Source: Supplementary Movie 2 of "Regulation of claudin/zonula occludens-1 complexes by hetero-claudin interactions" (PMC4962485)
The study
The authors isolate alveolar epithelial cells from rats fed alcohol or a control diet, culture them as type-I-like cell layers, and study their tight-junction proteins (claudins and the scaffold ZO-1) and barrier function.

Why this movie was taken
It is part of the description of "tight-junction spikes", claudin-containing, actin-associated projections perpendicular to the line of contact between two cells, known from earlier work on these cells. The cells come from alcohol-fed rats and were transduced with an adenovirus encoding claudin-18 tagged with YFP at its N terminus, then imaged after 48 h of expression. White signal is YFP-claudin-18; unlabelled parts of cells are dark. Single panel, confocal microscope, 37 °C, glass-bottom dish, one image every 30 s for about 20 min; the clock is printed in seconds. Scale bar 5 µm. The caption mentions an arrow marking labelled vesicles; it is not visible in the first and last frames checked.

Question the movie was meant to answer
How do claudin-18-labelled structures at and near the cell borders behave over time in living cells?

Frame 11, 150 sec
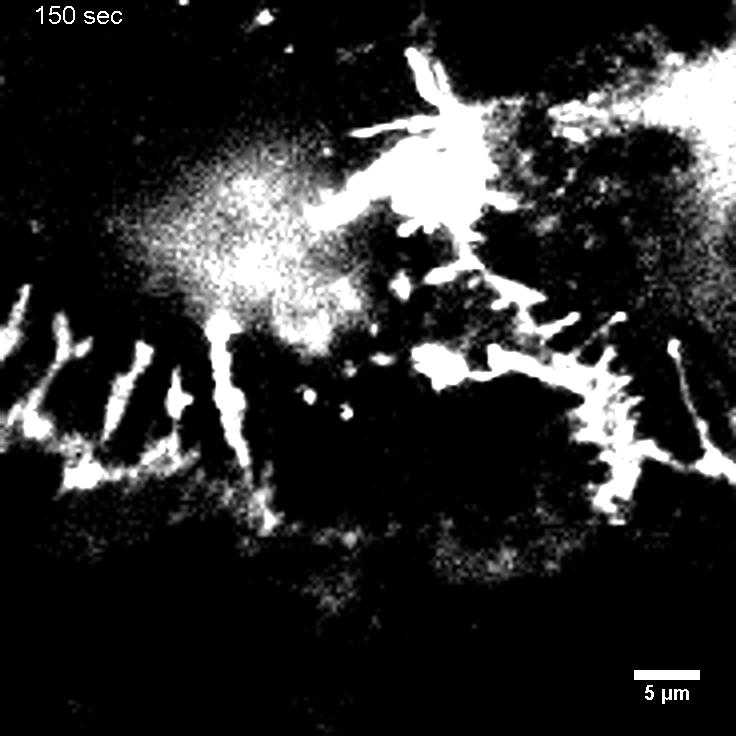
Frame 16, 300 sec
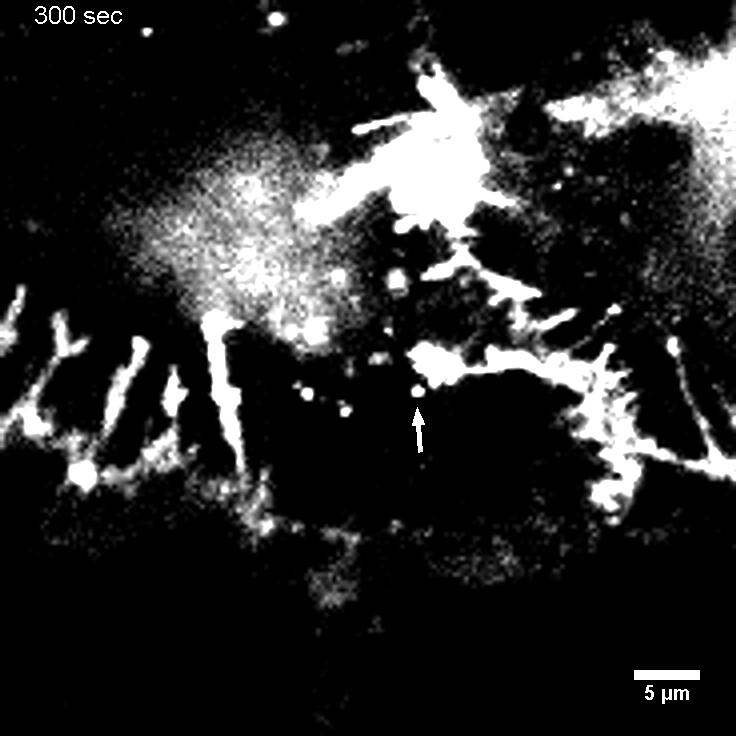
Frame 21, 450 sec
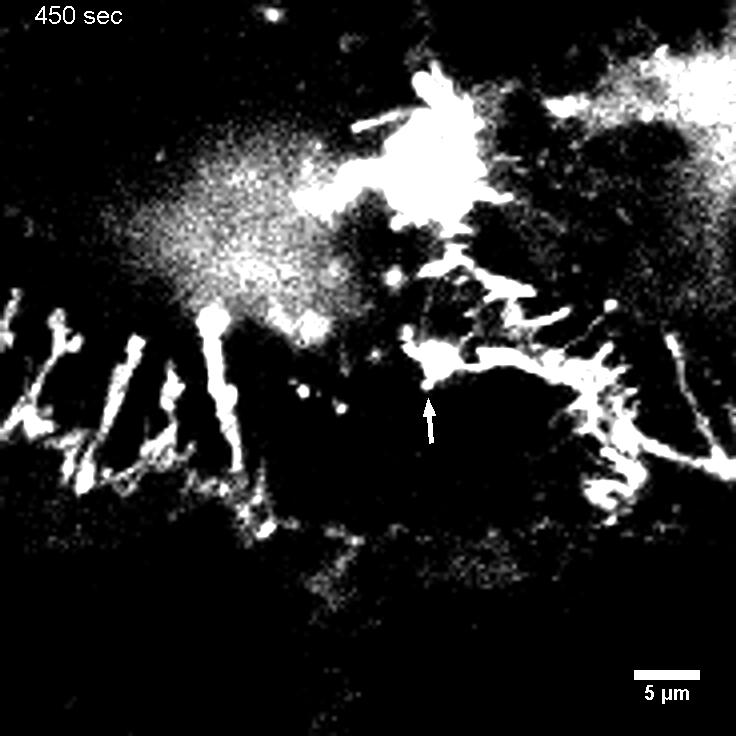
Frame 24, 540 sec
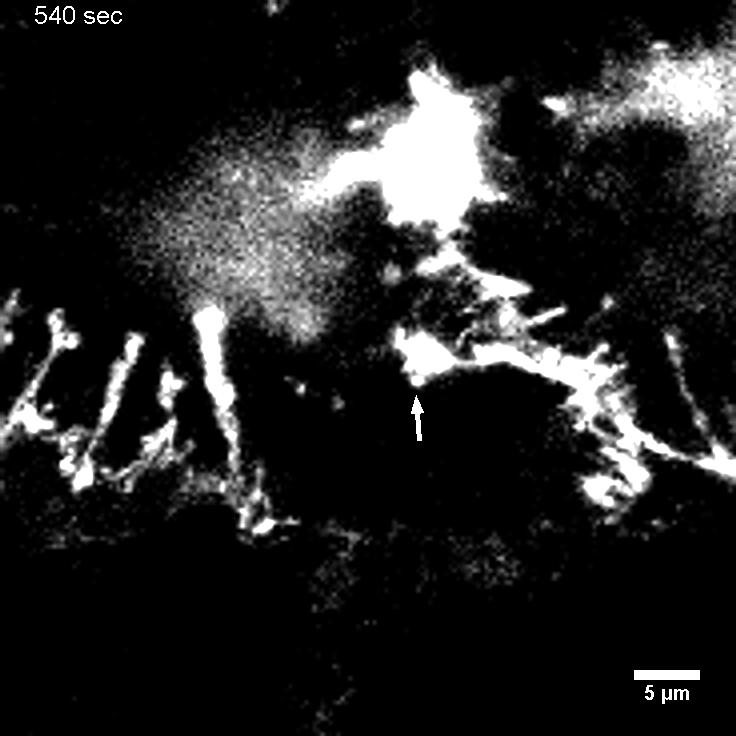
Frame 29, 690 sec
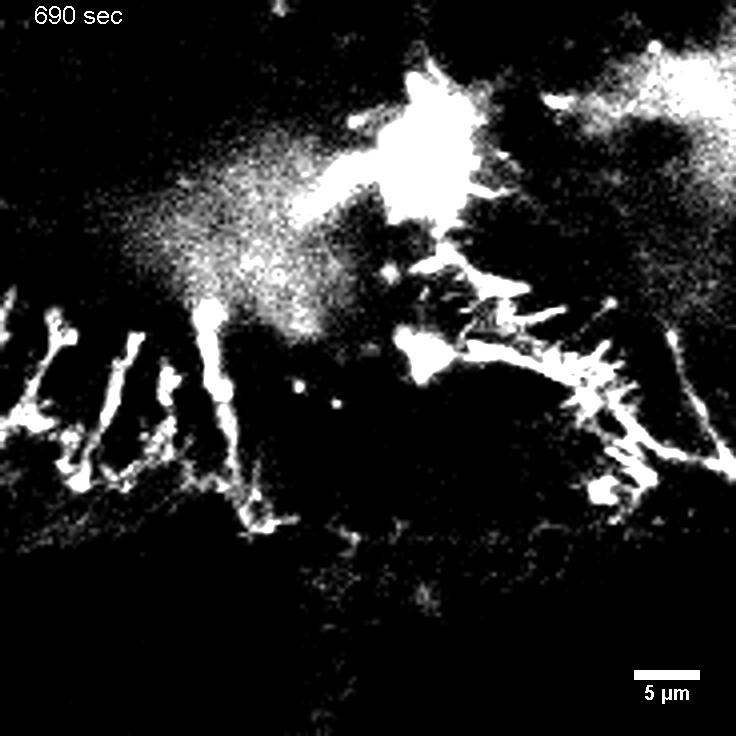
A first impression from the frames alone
Two claudin-18 beads on opposite sides of one spike tip detach and rejoin together. Seen: by 450 s (frame 21) a bead touches the tip on each side. At 480 s both stand apart, and by 540 s both touch again. Two independent scission and fusion events would rarely coincide. Inference: one process probably acts on the whole tip. It could narrow under cortical tension or rotate, with both beads held by necks too thin to see. The interval overlaps the shared dimming attributed to focus drift, so a small axial shift could make both necks disappear at once. The arrowed bead nevertheless stays bright and compact at 480-510 s while the paired puncta dim. This weakens the reading of these events as separate budding and re-docking.

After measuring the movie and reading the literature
Two claudin beads briefly leave one junction spike
On one junction spike, two bright claudin-18 beads stand slightly apart for two images and then touch it again, but their timing agrees in at most 4 of the 5 images they share, too few to tell a linked event from a coincidence, and the authors already show one of the beads as a fusing vesicle.

What cannot be tested comes first. One plane every 30 s, with clipped grey levels and no membrane dye, cannot show scission, fusion, necks or tension. Timing can be tested, but on 1 pair of beads, 1 spike and 5 shared frames.

The spike ends in a broad, changing claudin-18 mass. One bead sits at its lower edge (the authors' arrow), another at upper left. Both are joined at 450 s, stand off at 480-510 s, and are joined again at 540 s. The grey level at which bead and spike separate goes 255, 111, 108, 246 for the lower bead and at least 252, 63, 144, 255 for the upper. The sighting is real at 7 of 7 cuts from 150 to 240; at 120 and 135 the upper bead parts at 480 s only.

'Together' is weaker. Agreement over the shared frames is 3 or 4 of 5, never 5. From cut 150 up, the upper bead is already off at 420 s while the lower is on. Three of 10 placements of the lower bead's gap frames match as well or better. Against chance, if the gap frames must be consecutive the observed placement is the best 1 of 4, both beads part in one interval, and they move outward together, from 58 to 70 px. The first reader's claim that such coincidence is rare is unproven; so is independence.

Drift is at most 0.2 px when they part. Dimming starts at 480 s but is deepest at 540 s, when both beads are attached, and the lower stays saturated. Focus alone fails but may have thinned the upper contact.

For necks, a blur model was fitted at four mask levels. At 510 s both gaps are brighter than predicted in 8 of 8 fits. At 480 s the lower is not. The model errs by up to about 40 grey levels on other gaps, so only the lower bead at 510 s stands out (108 against 42-57). That is a hint of a bridge in one frame.

The lower bead is the paper's own fusion example, Fig. 3c, which prints 300 and then 480 s. Between them the movie shows it joined from 360 to 450 s. If it is one bead, it made and lost contact before the printed fusion; identity is inferred. Fig. 2g,h and Supplementary Fig. 3 do not address this. Repeated kissing by vesicles is known elsewhere (PMC8440521). Movie 1 shows no obvious pair.

I put separate brief contacts overlapping by chance at about 50%, necks 25%, a shared tip process 15%, focus 10%. The solid part is already in the source paper. What remains is a caution about Fig. 3c, on one bead.

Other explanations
1) Thin necks that never fully part (about 25%; could hold with or without shared timing). At 510 s the bottleneck exceeds the blur-model prediction in 8 of 8 fits (4 mask levels, 2 beads): lower 108 seen, 42-57 predicted; upper 144 seen, 72-111 predicted (fit SD 22-38). Against: at 480 s the lower gap needs no neck (111 seen, 102-144 predicted), and the upper excess is small (63 against 36-45, SD 27-38). The model is imperfect on other gaps: 300 s is right (21 against 18-33), 330 s ranges 138-180 for 141 seen, and the upper gap at 420 s is over-predicted (153-168 for 129). Errors reach about 40 grey levels, so only the lower bead's 510 s excess (51-66) clearly stands out: 1 of 4 gaps at 480-510 s. A tapered tip or movement during the scan could also give it.
2) One process acting on the whole tip (about 15%). For: shared parting interval and outward shift. Against: mismatch at 420 s, different recovery at 510 s; opened body area 1325, 1280, 1542 px at 450, 480, 510 s, so no sustained narrowing. Rotation was judged only from bead positions, which do not turn together at 540 s; weak.
3) Focus shift hiding both contacts (about 10%). For: dimming starts exactly at 480 s, and the upper bead dims. Against: 540 s is dimmest by frame mean and in 3 of 3 reference puncta, yet both beads are joined; the lower bead stays saturated. It may still contribute to the upper gap.
4) Display threshold: explains part of the upper bead's gap (separate at 510 s only above level 144), not the visible lower gap.

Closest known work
Nearest: PMC4962485 (source; opened in passages, Figs 2 and 3 viewed). Same spike, same lower bead, called fusion. Left as new: the earlier joining and parting (360-480 s) dropped from Fig. 3c, and a second bead with partly matching timing. 
PMC8440521 (opened, passages): optogenetic vesicle tethering; kissing instead of full fusion, and occasionally repeated kissing by the same vesicle. Same: repeated contact without full fusion. Differs: exocytic vesicles with a pH-sensitive cargo, no junction spike, no paired vesicles in the passages read. 
PMC5557494 (opened, passages): claudins taken into neighbouring cells in double-membrane vesicles (MDCK, claudin-5 among others). Same kind of vesicle at cell contacts; no repeated or paired docking in the passages read. 
PMC3513318, PMC3907498 (search abstracts only): desmoglein endocytosis in keratinocytes, a related analogy. 
A paper on dynamin-2 at spikes, recalled from memory, was not found by search.

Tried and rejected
Came out against or mixed: timing is never 5 of 5; the consecutive-bout test gives 1 of 4, against my chance reading; the blur model over-predicts one real gap (420 s), weakening the neck evidence. Rejected: drift (too small at 480 s), repeated frames, focus alone. Corrected: in a check the lower bead was read off its true position at 420, 540 and 570 s; a check replaces the 420 and 540 s values, and 570 s is not used. Not possible: necks, fusion, tension and bead identity. Pairing in Movie 1 was checked only by eye. Searches cover titles and abstracts only.

